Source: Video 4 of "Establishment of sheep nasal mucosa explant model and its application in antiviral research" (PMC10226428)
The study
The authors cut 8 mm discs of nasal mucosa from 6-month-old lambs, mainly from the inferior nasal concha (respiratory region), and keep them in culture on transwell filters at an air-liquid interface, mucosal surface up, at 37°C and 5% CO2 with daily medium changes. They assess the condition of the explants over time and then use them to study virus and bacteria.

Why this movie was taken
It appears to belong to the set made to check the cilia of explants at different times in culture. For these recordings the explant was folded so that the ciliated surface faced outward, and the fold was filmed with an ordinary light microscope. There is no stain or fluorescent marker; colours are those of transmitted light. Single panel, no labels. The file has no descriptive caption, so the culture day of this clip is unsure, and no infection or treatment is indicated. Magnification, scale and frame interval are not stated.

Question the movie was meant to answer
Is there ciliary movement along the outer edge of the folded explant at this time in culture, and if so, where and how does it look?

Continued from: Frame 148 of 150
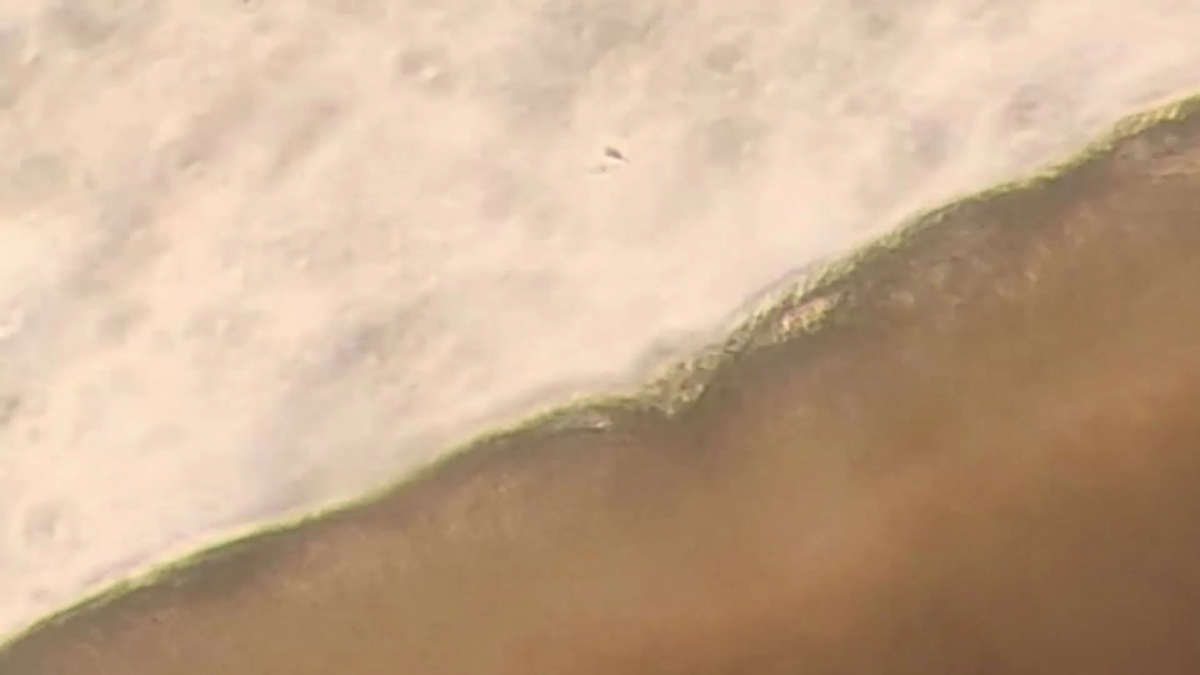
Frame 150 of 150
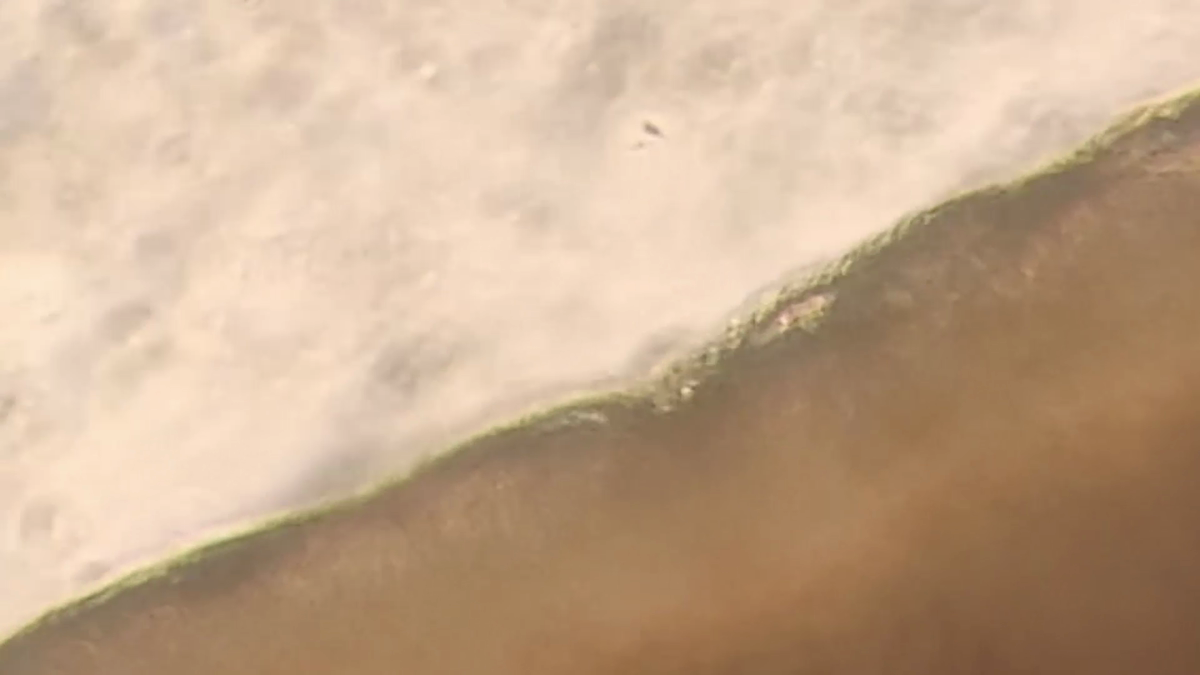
Fluid beyond the mucosa is still flowing along the crest as the clip ends, so multiciliated cells with aligned effective strokes probably remain active. The dark fragment and its paler trailing piece advance together along their earlier path while settled debris holds its place. The second step is longer than the first, which could reflect uneven flow or uneven frame timing. Soft shadows farther upstream change shape, and one seems to shift toward the smooth crest, but such shadows have swayed together across the whole fluid and do not count as transport.

The oblique ridges beside the pale pocket soften and a bright point appears in the ragged stretch. In these last refocused frames, a focus change and cilia caught at another phase cannot be told apart.

Across the clip, two independent signs support working cilia after culture: the apical border redraws its fine texture from frame to frame while debris and tissue beside it do not, and bodies close to the border are carried one way along it. The distant fragment is weaker evidence, since convection could carry it. Individual strokes, beat frequency and the share of cells beating remain unknown.

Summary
Multiciliated cells in the sheep nasal epithelium were very probably beating throughout the clip and kept a one-way current running along the explant surface. Dynein bends each cilium using ATP; when neighbouring cells share an effective stroke direction, they push fluid, mucus and debris along the tissue. Over a stable crest, the apical border redrew its fine texture from frame to frame in every focus-stable part of the clip (measured over frames 3-143), while settled debris and deeper tissue changed far less. Apparent tissue shifts at frames 28-33 were camera or focus changes, since settled debris moved too. Ringed bodies, probably shed cells or mucus, moved along the smooth crest from about frames 20-27 onward, past the ragged stretch and pale pocket (frames 46-80), and others followed (frames 91-131), some skimming the border itself. Several slowed by about a third near the surface but kept moving. A distant fragment still moved the same way at frames 132-150. A large blurred body that swayed in and out did so in step with soft shadows across the whole fluid, so it was probably an out-of-focus or camera effect. The epithelium stayed continuous around its ragged stretch and pale pocket, with no visible cell detachment.

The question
Yes, ciliary movement along the folded edge is very probable. The direct sign is a band of rapid texture change confined to the apical border, strongest from the ragged stretch to beyond the pale pocket and weaker along the smooth crest. It loses its pattern within one frame, which slow refocusing would not do, and nearby debris of good contrast does not share it. Three other clips from the same study show a similar band along the edge. The second sign is one-way transport beside the crest while settled bodies stay put, seen along the smooth crest (frames 20-52 and 91-100), past the ragged stretch (frames 46-62 and 100-108) and beyond the pocket (frames 66-80 and 111-131). Convection may add to the distant flow. Individual strokes, metachronal waves, beat frequency, the share of active cells and the culture day cannot be judged.

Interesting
1. Flow was fastest near the tissue. Bodies close to the border moved at up to twice the speed of specks far out (frames 46-79), as reported for beads over beating nasal cilia (PMC5510807). One sustained direction also suggests that planar polarity survives in culture. Confidence is moderate, because depths are unknown. Tracking beads at known depths, before and after stopping the cilia, and staining basal feet would test this.

2. Bodies slowed by about a third at the ragged stretch (frames 55-61 and 102-107) and farther along the border (frames 124-131), while a droplet passed freely (frames 86-94). Border texture changed most at and beyond the ragged stretch, so sticky mucus or an eddy at the notch is likelier than missing beating there. Confidence is low to moderate, since texture change also depends on contrast. High-speed imaging of the same sites, then staining for cilia and mucins, would separate these.

3. The border texture at the ragged stretch and beside the pocket kept almost no memory from one frame to the next and often tended to reverse. The beat is therefore probably too fast for this frame rate, so any wave direction read from the clip could be false. Confidence is moderate. Recording at several hundred frames per second would give the true frequency and wave direction.

